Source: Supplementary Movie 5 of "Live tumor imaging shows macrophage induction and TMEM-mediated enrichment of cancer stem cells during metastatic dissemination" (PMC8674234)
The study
The authors grow human MDA-MB-231 breast cancer cells as tumors in the mammary fat pad of immunodeficient mice and film them through an implanted window by multiphoton microscopy. The cells carry tdTomato (marks the volume of every tumor cell) and SORE6>GFP, a destabilised GFP reporter switched on by the stem cell factors Sox2/Oct4 or their paralogs. Reporter-positive (SORE6+) cells are treated as cancer stem cells.

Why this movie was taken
It belongs to the description of how individual SORE6+ cells behave in the living tumor. It is a single-panel 3D surface reconstruction made from intravital images, on a dark grid. Yellow: one SORE6+ tumor cell. Grey: blood vessel, which in this study is labelled with injected far-red quantum dots. Scale bar 20 µm. No clock is printed, and the frame interval and exact mouse strain are not stated for this movie.

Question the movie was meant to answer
What do the shape and surface of a SORE6+ cell near a blood vessel do over time, and does any change have a direction relative to the vessel?

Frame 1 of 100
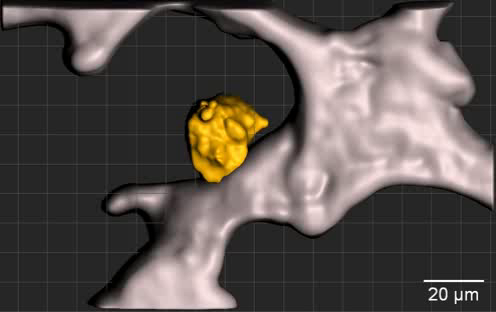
A breast cancer stem cell sits in the crook of a branching tumor vessel, rounded but already uneven in outline. This MDA-MB-231 cell counts as SORE6+ because Sox2/Oct4 or their paralogs drive its destabilised GFP, which fades unless transcription continues. The reconstruction shows shape only, so reporter strength cannot be read from it. The quantum dots fill the blood space, so the vessel surface approximates the lumen; endothelium and basement membrane are unseen, as are the matrix, macrophages and neighbouring tumor cells that probably surround this cell.

In other work, tumor cells in tissue move slowly by pushing out actin-driven protrusions, adhering to matrix and contracting with myosin, and some protrusions degrade matrix. Growth factors from perivascular macrophages or endothelium can bias them toward vessels. The movie tests whether this cell's protrusions appear at random or favour the vessel.

At the start, the cell body is roughly 20 to 30 µm across, with no long pseudopod. A short, pointed protrusion faces the vessel fork, and the tapered opposite end meets the lower branch in this view, though contact in depth is unproven. Small knobs on the side away from that branch may be blebs or segmentation roughness. One frame gives polarity at most, not direction of movement.

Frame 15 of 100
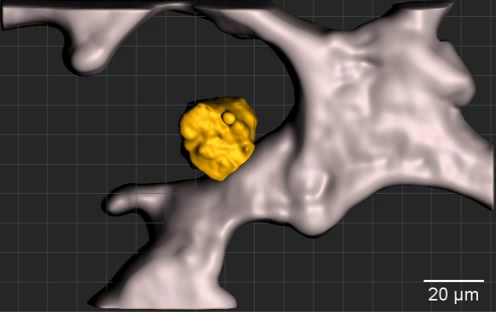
The stem-like cell draws in most of its first protrusion toward the vessel fork and rounds up without leaving its place. The tip shortens by about 3 µm over the first nine frames and blunts into a broad shoulder. A small corner returns there at frames 13 and 14, then drops out at frame 15 as the whole outline briefly shrinks. In other MDA-MB-231 tumors, slow cells carry narrow protrusions with cortactin-rich tips, often beside vessels, which were identified as invadopodia and extend and retract in cycles [PMC4227649]. This point could be one, but no actin, cortactin or matrix is labelled. Rounding before division could look similar, but nothing here shows division.

The body fills out on the side away from the fork by only about 3 µm, while its lower end stays beside the lower branch. That is reshaping around a held position, not migration. Much of the change is gradual, but the cell also swells by about 15% in one frame, at 13. In the paper's fluorescence sequence of what appears to be the same cell (Supplementary Movie 4), neighbouring tumor cells brighten at the matching moment, so this swelling probably follows the signal rather than cell growth. The knobs change too quickly to follow individually and fit either blebbing or surface-fitting noise.

So far the cell shows no sustained bias toward the vessel. The vessel is unchanged, probably a fixed reference surface, so it reveals nothing about vessel remodelling.

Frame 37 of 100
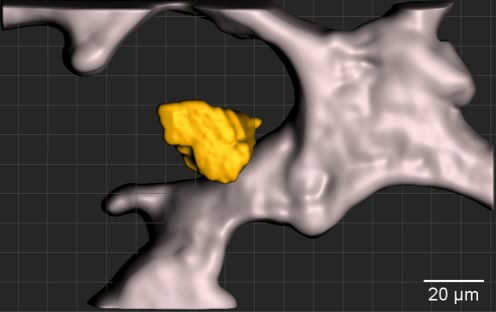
The stem-like cell ends this interval with a broad lobe reaching into the tissue away from the vessel fork, its edge about 7 µm farther out, but most of that extension arrives in jumps. The outline barely changes up to frame 24, while small knobs, compatible with blebs, persist on its upper surface. The knobs vanish and the lobe appears within one frame, at 25. The lobe then lengthens by only 1 to 2 µm up to frame 35, before the surface shrinks at 36 and swells by almost a fifth at 37. In the fluorescence sequence of what appears to be the same cell (Supplementary Movie 4), neighbouring tumor cells change in focus or brightness at the matching moments, and the plane shown contains no comparable lobe. The jumps are therefore probably partly imaging steps, and the slow lengthening between them is the better evidence for a protrusion.

That slow advance of a blunt, wide front would fit a pseudopod driven by branched actin, perhaps aided by myosin-generated pressure, though neither is labelled. On the fork side a small point sharpens from frame 25 and persists, still 2 to 3 µm short of its first length, so probing there has not ended. The lower end barely moves, as an adhesion near the lower branch would allow, but none is shown.

The cell is therefore extended in opposing directions, with its larger part away from the fork. This gives no support to simple attraction toward the vessel; unseen matrix or neighbouring cells could shape it.

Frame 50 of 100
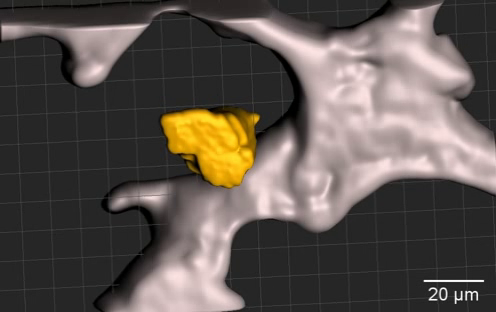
The stem-like cell shows no new protrusion, retraction or displacement here. The same lobe, point and fine surface ridges persist together, whereas earlier the knobs changed quickly, and the cell and vessel then tilt together as the viewpoint rotates. Playback is probably holding one time point to show the cell in depth, so this stillness is not evidence that the cell has paused or that adhesion has stabilised its protrusions.

The new angle still shows the broad lobe reaching into the tissue away from the fork, with the small point on the fork side, so the two-ended shape is not peculiar to the first view. The cell's lower end now projects a little farther across the lower branch. This is a parallax shift, not movement toward the vessel; it fits a cell lying partly in front of the branch and leaves contact unresolved.

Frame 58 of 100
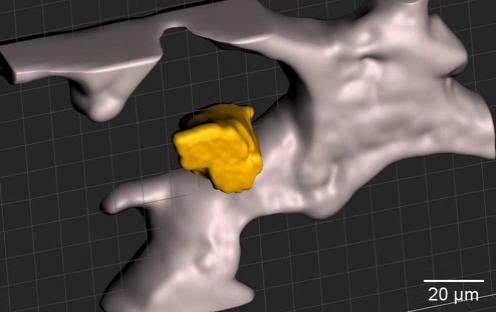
The stem-like cell again shows no new protrusion or retraction. Its lobe, point and lower end keep their arrangement while cell and vessel turn together, so this is still one held time point and says nothing about how stable the protrusions are.

The turn shows that the cell is polarised in depth as well as across the tissue. The broad lobe and the lower end form a thick, flat-faced slab nearer the viewer. The small fork-side point belongs to a deeper part of the body, which emerges behind that slab. The two protrusions therefore probably grew in different tissue layers, perhaps along different matrix gaps, although coarse depth sampling could exaggerate the step between them.

The lobe foreshortens as the view tilts, so the earlier 7 µm is a projected distance rather than its true extension. The lower end still overlaps the lower branch, leaving contact with the vessel undecided.

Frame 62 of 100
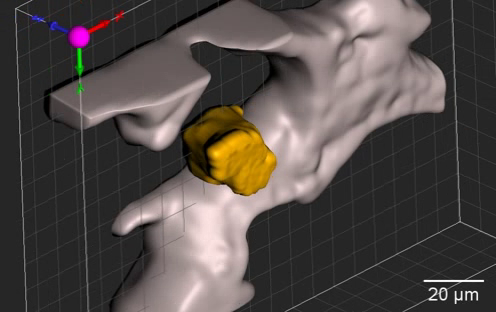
The stem-like cell still shows no new protrusion or retraction. The same flat-faced slab and fork-side point turn with the vessel, so this remains a held time point and cannot show whether the protrusions last.

The more oblique view shows how much of the cell lies in depth. A broad deeper body emerges behind the slab on the side away from the fork, where the slab's lobe had hidden it. The cell is therefore a thick body with a ledge-like front part, not a thin sheet. The lobe now overlies that body instead of reaching past it, because it is seen closer to end-on; this view alone does not show that the lobe also points out of its original plane.

The slab slides across the lower branch as expected if it lies in front of it. The deeper body is thus the likelier site of any vessel contact, but no contact is resolved. Unseen matrix gaps could shape the ledge, though sparse optical sections might sharpen its step.

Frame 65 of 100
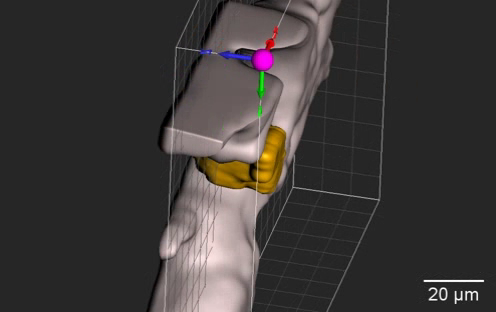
The stem-like cell still shows no new protrusion or retraction; cell and vessel turn rigidly together, so this is the same held time point. Seen nearly along the vessel, the cell spans at least 30 µm in depth, partly hidden, and sits beside the vessel through much of that depth. Its shallow end overhangs the lower branch. Some of this length may be axial blur.

The lobe is a ridged ledge standing out from the cell's shallow end, with the deeper body recessed behind it, so it lies mostly within one shallow layer. Probably the cell advanced into one accessible matrix gap while its deeper part stayed put, though no matrix is labelled and the ledge's sharp step may owe something to how the optical sections were fitted.

The neighbouring branch now hides part of the cell, but only by crossing the line of sight. The cell occupies a niche between vessel segments, where nearness alone does not show attachment.

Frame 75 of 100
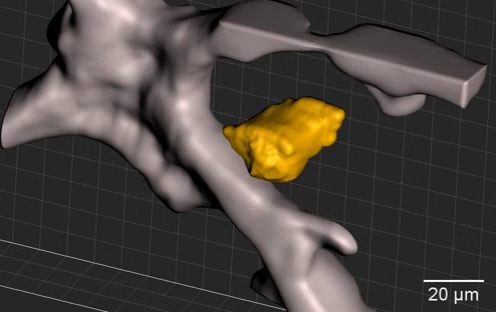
The stem-like cell still shows no new protrusion, retraction or displacement: its knobs and ridges stay fixed to one another while cell and vessel turn together. This remains a held time point, so it cannot show whether the protrusions last.

The new side reveals an elongated cell, about 40 µm along its longest visible axis by the scale bar, which combines its depth with its reach across the tissue; axial blur may stretch it. One end carries a small point and a rough face beside the lower branch; the opposite end, probably the ledge seen earlier, is blunt and knobbed and reaches into the space away from that branch. A clear gap, at least roughly 10 µm, separates the cell from the upper branch, which rules out contact with that lumen in the region shown.

The deep end lies beside the lower branch and could be adhering to perivascular matrix while the other end probes elsewhere, but neither adhesion nor matrix is labelled.

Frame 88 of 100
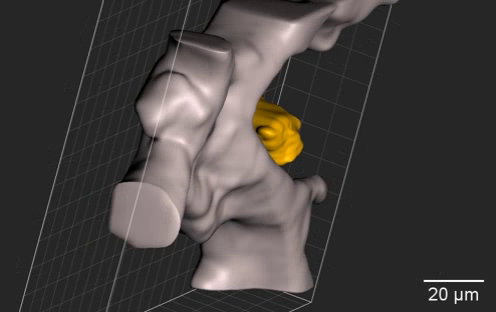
The stem-like cell again shows no new protrusion, retraction or displacement. Its ridges and knobs turn rigidly with the vessel, so this remains a held time point and says nothing about how long the protrusions last.

The turn shows the cell lying beside the lower branch, with open space between it and the upper branch until the vessel trunk crosses the line of sight and hides its fork-side point. The point and lower flank come within a few micrometres of the lower branch in projection, but true contact is still unresolved. The cell is therefore probably perivascular without being wrapped around the vessel.

The vessel is thick, irregular and lumpy, as tumor vessels often are. Its flat ends are cuts at the imaging limits. A short rounded side stub could be a sprout or a poorly perfused capillary, since quantum dots report only filled lumen.

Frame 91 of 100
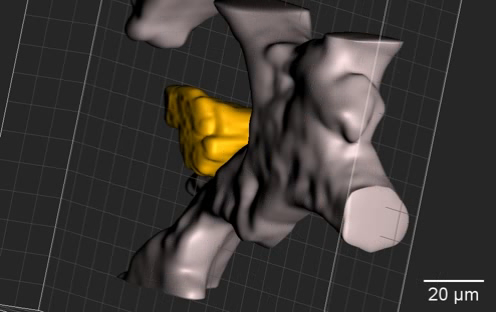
The stem-like cell again shows no new protrusion, retraction or displacement. Its knobs and ledges turn rigidly with the vessel, so this is still the held time point, and the cell passes behind the trunk only because the viewpoint swings round.

Seen obliquely from the trunk end, the cell is broad and blunt where it reaches into the tissue and tapers toward the fork until the trunk hides it. The polarity first seen at frame 37 therefore belongs to the whole cell, but it gives an orientation relative to the vessel, not a direction of travel. At least 10 µm of open space still separates the cell from the upper vessel segment, while its lower end overlaps the lower branch in projection, leaving contact undecided.

Cell and vessel both look rougher under this grazing light, so the pits and furrows should not be read as ruffles. The side stub is seen almost end-on and half hidden, so its form cannot be judged here.

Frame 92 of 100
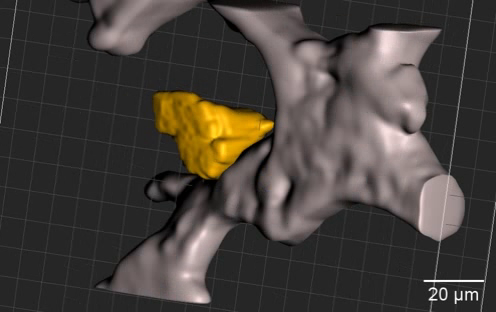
The stem-like cell again shows no new protrusion, retraction or displacement. Its ridges and ledge keep their arrangement as cell and vessel turn together, so this is still the held time point.

The turn brings the cell's fork-side point out from behind the trunk. It is a narrow tip that tapers from the body into the crotch between trunk and lower branch, ending within a micrometre or two of the trunk's outline in projection. The cell's thin end thus points into the fork while its bulk extends into open tissue, consistent with a probing or anchoring process at the perivascular matrix. The tip could still lie deeper than the trunk wall, and the visible wall marks only the lumen, so neither contact nor entry into the vessel is shown.

The vessel's side stub appears as a blunt, rounded projection; a sprout or poorly filled capillary remains possible.

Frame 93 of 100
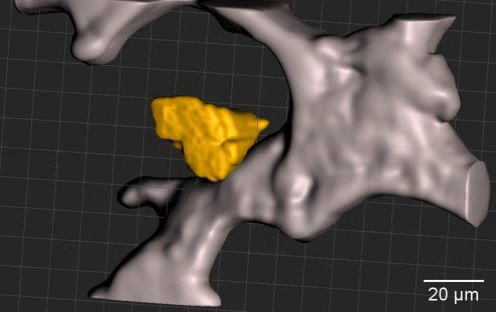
The stem-like cell again shows no new protrusion, retraction or displacement. Its ridges, ledge and fork-side tip keep their arrangement while cell and vessel turn together, so this is still the held time point.

The new angle opens a clear gap of about 8 µm between the tip and the trunk, so the closeness I described in the last note came from the line of sight, and the rendered tip does not touch the trunk lumen. A thinner process could still cross the gap unseen: in the fluorescence sequence of what appears to be the same cell (Supplementary Movie 4), a faint tdTomato strand continues from this tip into the fork at about the matching time. The space probably also holds matrix, a macrophage or another unlabelled cell, besides endothelium. The tip points into the fork, but orientation alone does not show attraction to the vessel.

The cell's lower end still overlaps the lower branch, leaving it the likeliest place for vessel contact, though none is resolved. The side stub now extends as a longer, blunt-ended process, which fits a filled sprout or a partly perfused capillary.

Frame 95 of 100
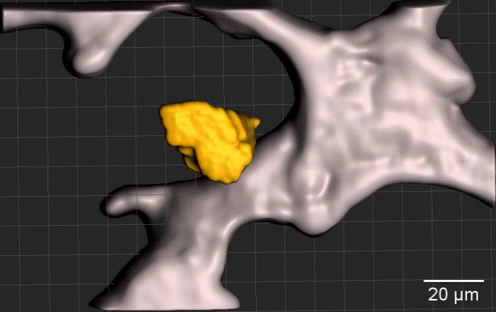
The stem-like cell shows no new protrusion, retraction or displacement. Its lobe, lower end and fork-side tip shift only as cell and vessel turn together, so this is still the held time point.

The view is now nearly face-on again, and the cell once more shows a broad lobe reaching into the tissue away from the fork and a lower end overlapping the lower branch. The fork-side tip slips partly behind the slab, and a piece of deeper body emerges beneath the lobe, which supports a shallow ledge in front of a recessed body. The tip is now more than 10 µm from the trunk but only about 5 µm from the shoulder of the lower branch in projection. My 8 µm gap was therefore also view-dependent, but open space at both angles means that any link to the trunk would have to be a process too thin to be rendered.

The vessel's side stub remains smooth and blunt-ended, fitting a filled sprout or partly perfused capillary.

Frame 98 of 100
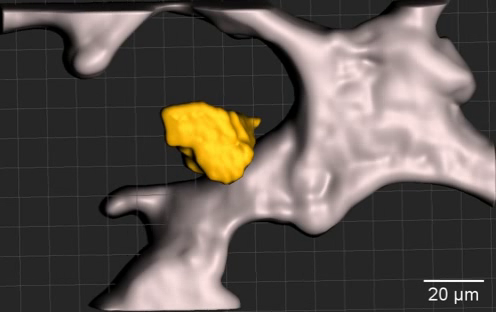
The stem-like cell changes slightly at its lobe while holding its position and overall polarity. Between frames 95 and 96 the lobe's upper edge goes from flat to gently arched and its ridges soften; the surface then holds for a frame and changes a little again by frame 98. The view still rotates slightly, but the cell's surface changes more than the vessel's, so playback has probably resumed through new time points. Minor actin remodelling or contraction at the cell cortex could produce changes of about a micrometre, but so could a slightly different surface fit, since the outline has jumped before without any sign of movement.

The fork-side tip, the recessed deeper body and the lower end overlapping the branch all keep their places. The opposed protrusions thus outlast several more samples, as they already did between frames 25 and 37. Such persistence would fit a long-lived protrusion, such as an invadopodium on the fork side, better than a passing bleb, though no marker identifies either. The lobe neither advances nor turns toward the vessel, so vessel-directed movement remains unsupported.

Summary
This SORE6+ breast cancer stem cell reshapes itself beside a tumor vessel while largely holding its place. In other tumor cells, actin drives protrusions, myosin retracts them and adhesions decide which persist; none of these is labelled here. No clock is printed. Supplementary Movie 4 appears to show the same cell by fluorescence, with 3.5 min steps; if the match holds, frames 1 to 37 cover about 2.4 h.

At frame 1 the cell is rounded, with knobs and a short point facing the vessel fork. By frame 9 the point has shortened by about 3 µm. The outline jumps at frames 13, 25 and 37 and dips at 15 and 36. At the matching times in Movie 4, neighbouring tumor cells also change in brightness or focus, so these jumps are probably partly imaging steps. Between them, a lobe away from the fork lengthens slowly (frames 25 to 35) and a small point persists on the fork side. From about frame 38 to 95 the view rotates around one held time point, showing a thick, elongated perivascular cell with a shallow ledge and a recessed deeper body. From frame 96 small changes resume. The vessel stays fixed, probably a reference surface.

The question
The movie answers this partly. The cell's shape changes: the point shortens gradually (frames 1 to 9), and the lobe lengthens slowly after appearing in a jump (frame 25). The lobe's edge ends about 10 µm from its first position by frame 37. Even taken at face value, about 4 µm/h, that lies within the 2 to 15 µm/h reported for slow MDA-MB-231 cells with invadopodia [PMC4227649]. Fine surface changes are less certain, because blebs or ruffles cannot be separated from reconstruction noise.

Direction is not settled. The largest extension is away from the fork, which gives no support to simple attraction, yet a small point faces the fork at the start and again later. Frames 75, 92 and 93 show the cell close to the lower branch without resolving contact, and frame 93 shows open space between the rendered tip and the trunk. No movement into or sustained travel toward the vessel appears. One cell cannot establish a bias.

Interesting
1. The fork-side point shortens and then sharpens again on the same side (frames 1, 9, 25, 37), and in Movie 4 a faint tdTomato strand later continues from it into the fork. This could be an invadopodium extending and retracting toward a local cue. Confidence is low to moderate. Live cortactin or Tks5 labelling with a matrix-degradation reporter would test it, using many cells and randomised vessel positions as a control.

2. The lobe appears just as neighbouring cells change focus (frame 25), and the matching plane in Movie 4 shows no lobe of that size. It could be a pseudopod at another depth, or signal from a different depth or a touching neighbour newly included in the surface. Confidence in a real slow protrusion is low to moderate. Fitting the surface again after correcting brightness and depth, alongside a neighbouring cell as control, would separate these.

3. The vessel's side stub keeps a blunt end from most angles (frames 75, 92, 98). It could be a filled sprout or a partly perfused capillary. Confidence is moderate for a blind-ended lumen and low for angiogenesis. Endothelial labelling with repeated quantum dot injections would show whether wall continues past the stub and whether it grows.

